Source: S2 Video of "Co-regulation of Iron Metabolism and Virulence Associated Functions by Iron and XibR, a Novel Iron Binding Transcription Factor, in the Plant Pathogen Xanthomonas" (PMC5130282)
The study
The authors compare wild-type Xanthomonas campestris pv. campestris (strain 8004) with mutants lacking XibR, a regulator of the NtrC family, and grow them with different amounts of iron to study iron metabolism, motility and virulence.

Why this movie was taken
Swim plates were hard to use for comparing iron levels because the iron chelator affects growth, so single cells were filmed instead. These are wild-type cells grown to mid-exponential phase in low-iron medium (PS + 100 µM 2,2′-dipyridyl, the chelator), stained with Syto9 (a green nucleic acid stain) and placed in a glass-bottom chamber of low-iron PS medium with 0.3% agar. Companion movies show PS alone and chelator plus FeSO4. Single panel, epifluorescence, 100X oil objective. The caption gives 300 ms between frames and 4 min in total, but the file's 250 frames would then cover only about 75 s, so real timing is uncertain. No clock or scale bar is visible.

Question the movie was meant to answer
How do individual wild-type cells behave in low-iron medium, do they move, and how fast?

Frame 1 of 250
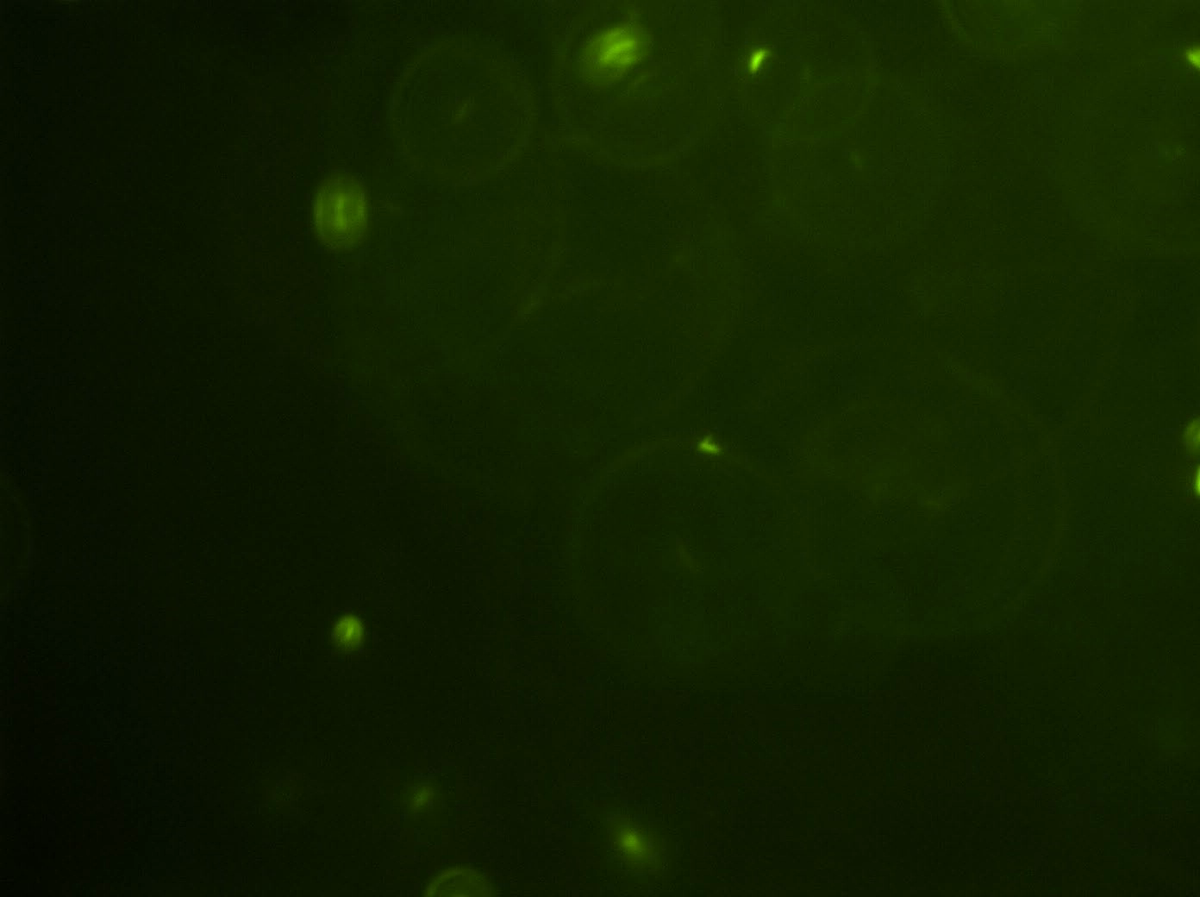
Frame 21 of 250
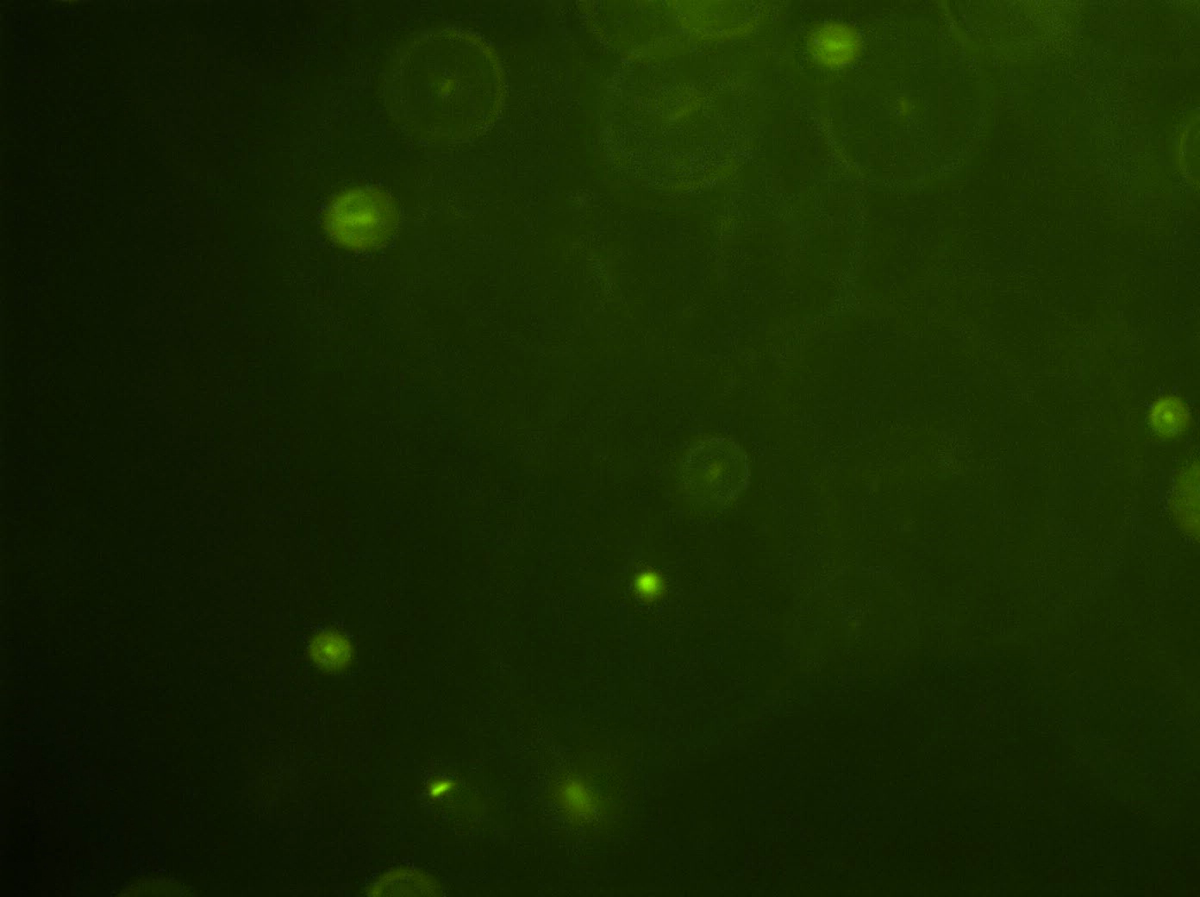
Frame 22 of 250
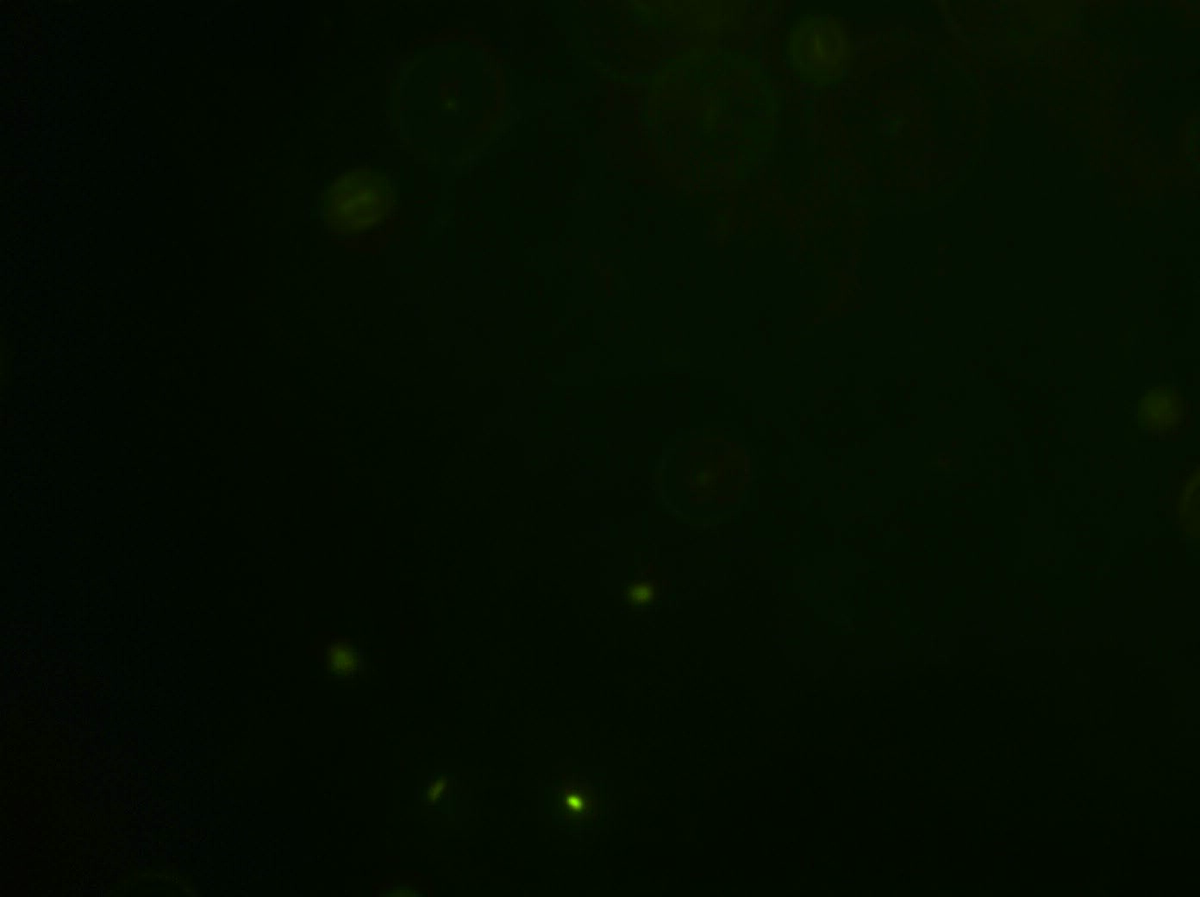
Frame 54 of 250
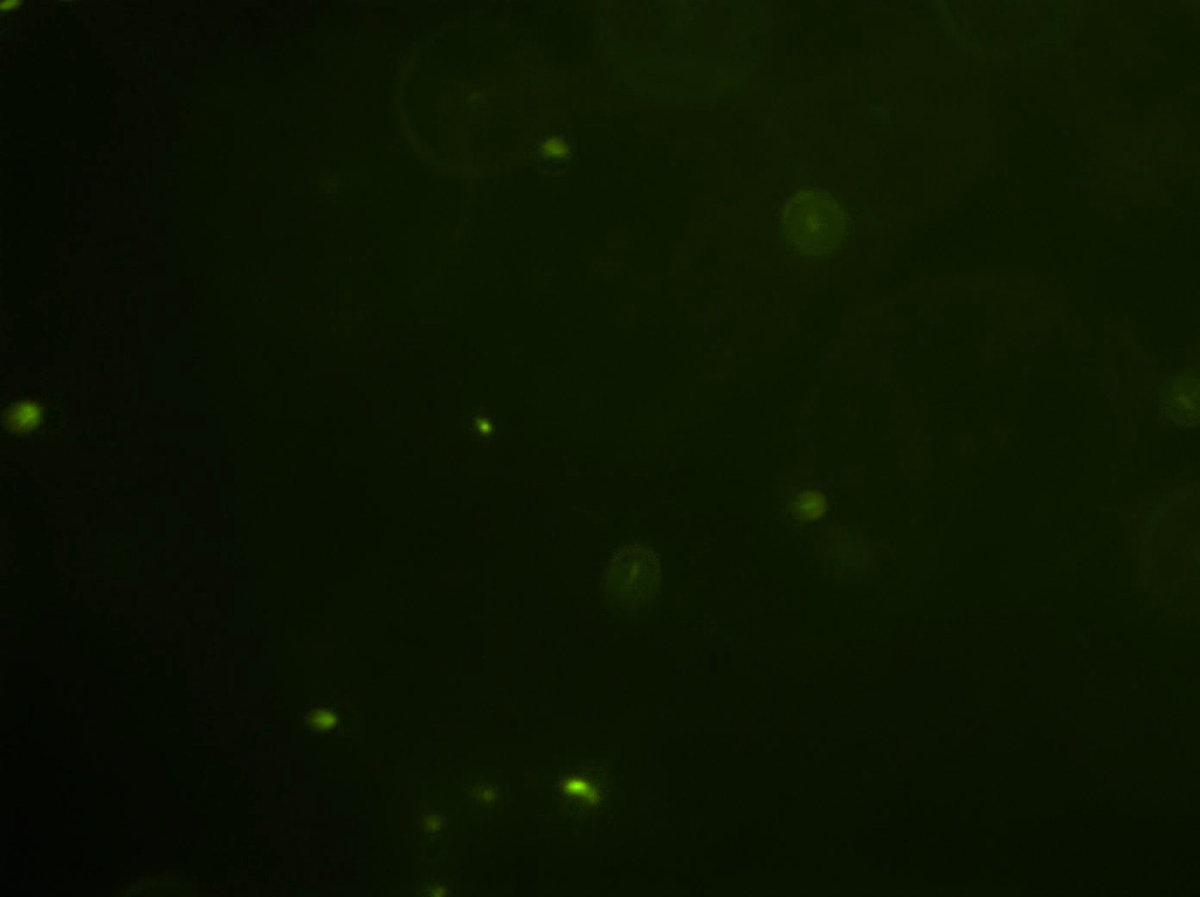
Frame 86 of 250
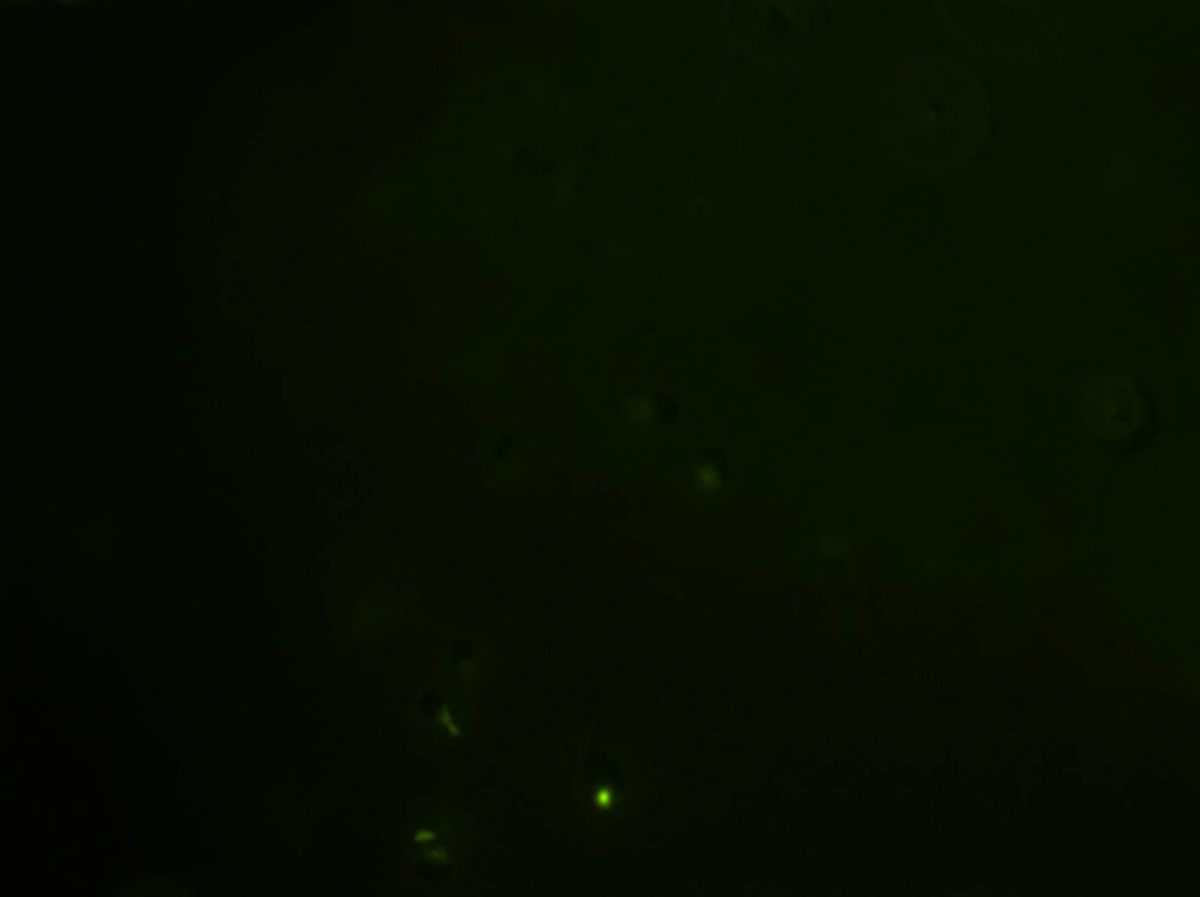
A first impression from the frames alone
Wild-type cells show no sustained swimming in a movie made to assay motility. Seen: cells turn, double back and cross focus independently, with short uncorrelated steps and no sustained run. Established knowledge: this species can swim with a polar flagellum. The earlier summary found the companion iron conditions much the same, so low iron is not a sufficient explanation. Inference: shared conditions may have stopped the motor (dye plus excitation light, oxygen depletion in the sealed gel, handling), few cells may have carried flagella, or swimmers may be missed by slow sampling. Any displacement-based speed could then mainly measure diffusion.

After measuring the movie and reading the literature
Bacteria in the swimming movies only drift randomly
In three movies filmed to compare bacterial swimming at different iron levels, 380 of 385 tracked cell segments showed no directional memory (the other five are about what chance gives), so the published cell "velocity" may mostly measure passive diffusion, although no killed or flagellum-less cells were filmed to prove it.

The test that would settle this, killed or flagellum-less cells in the same chamber, was not among the movies and cannot be run. What follows concerns only the sharp, trackable cells in three fields.

Xanthomonas campestris swims with a single polar flagellum (abstract), and this strain spreads in soft agar in the paper's swim plates. The movies were made because the iron chelator spoils such plates. The paper reads them as low iron raising movement by about 21% and added iron lowering it by about 32%.

The observation holds. Of 385 cell segments, 5 have persistent steps at p<0.01, about what chance gives, and 1 travels farther than randomly turned steps would. In the low-iron movie the step correlation is -0.007 (-0.045 to 0.028) and squared displacement grows nearly in proportion to time (exponent 0.94). The same measurement detects artificial motion of 6 px per frame added to the real tracks. Drift is negligible. Of 290 one-frame detections in the low-iron movie, 96 were viewed and none was a clear swimmer; recovery of inserted cells was incomplete.

Cells also turn about as inert rods should: scaled translation over rotation is 0.17-0.46, against 0.12-0.54 simulated for passive rods and at least 1.9 for 10 um/s swimmers; slow pushes of 1-3 um/s overlap.

Some measurements go the other way. Long cells move more along their axis than passive rods, most in the plain-medium movie (variance ratio 4.22, 1.73-10.9, only 21 steps). In the iron-supplemented movie the excess shrinks with lag from 1.60 to 1.30 and axial steps do not persist, which suggests measurement error, but the other movies have too few steps to check. Step lengths also have heavier tails than one diffusion constant gives.

The link to the published graph is partly inference. Its values, about 0.9, 1.1 and 0.8 um/s, are near what these steps give if frames are 0.96 s apart and pixels near 0.07 um. Without those assumptions, the iron-supplemented to low-iron step ratio is 0.69 (0.63-0.75), the published drop, and low-iron to plain is 1.12 (0.99-1.26), which includes no difference. Why the movies differ is untested, though matched cells in the third also rotate less.

Why the cells do not swim is undecided. Gradual light damage is disfavoured; arrest before filming and few flagella remain.

Separating diffusion from swimming with killed-cell controls is standard elsewhere (PMC9069135). What is new is only this case. The paper's chemotaxis, expression and swim-plate data do not rest on these movies.

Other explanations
1. Motors stopped before filming by dye, lamp, oxygen loss or handling (first reader). Fits passive motion; untested. Progressive light damage during S2 is disfavoured by steady steps. About 35% as main cause.
2. Few flagellated cells at mid-exponential phase. The paper's motA and flgG reporters rise late, which fits; the movies cannot show flagella. About 30%.
3. Weak or brief active motion along the axis in some cells. For: axial variance excess in long cells, clearest in S1. Against: no axial step-to-step persistence (S3 r = -0.12, n=611; S2 and S1 near 0 with 13-46 pairs), S3 excess shrinking with lag, 5 of 385 persistent segments. About 15%.
4. A fast minority missed by slow sampling, depth or dim staining. No clear streak in 96 of 290 isolated detections viewed in S2; incomplete recovery, poor in S3. About 15% that it exists; it would not rescue a velocity taken from trackable cells.
5. Ordinary-speed swimming hidden by reversals: 10 um/s simulated gives steps of 2.5-6.7 um and ratios of 1.9 or more, far above the data, at the one reversal rate tried (0.5/s). Under 5%.
6. Stage drift: mean drift under 1 px per frame. Rejected.
7. Iron changes motility and S2-S1 shows it: ratio interval includes 1, one field each. Not shown, not excluded.

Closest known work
Nearest opened: PMC9069135 (passages): tracks B. subtilis, separates motile from non-motile tracks, shows that non-motile cells follow Stokes-Einstein and uses heat-killed controls. Same principle; what is left as new here is only its application to these Xanthomonas movies and to Fig 5G.
PMC5130282 (opened): same movies, velocities reported as motility.
PMC5069736 (opened, passages): diffusivity as the most direct metric separating passive from motile cells; 11-38 um/s for marine swimmers; general.
PMC7029496 and PMC10714752 (keyword look only, no speed match): Xanthomonas motility.
PMC3826837 (abstract only): flagellar motility is not general among xanthomonads; genomic.
PMC13188907 (abstract only): P. aeruginosa slow "pause" mode with continuous reorientation in soft agar; an active mode alternating with runs, not seen here.

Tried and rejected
All-detection tracking with 30 and 60 px gates mixes halos and mislinks; replaced by sharp segments. A check returned no output and was rerun as a check. Axis-parallel motion as a swimming test: inconclusive and partly against my reading in long cells. Isolated-blip search: no clear swimmer, incomplete recall. Median-based Dt/(Dr L^2) values in a check had an awkward scaling and are not used. My earlier statement that chamber drag explains the iron differences is withdrawn as untested. Searches for Syto9 or light stopping swimming, and for Xcc single-cell speed, found nothing relevant.

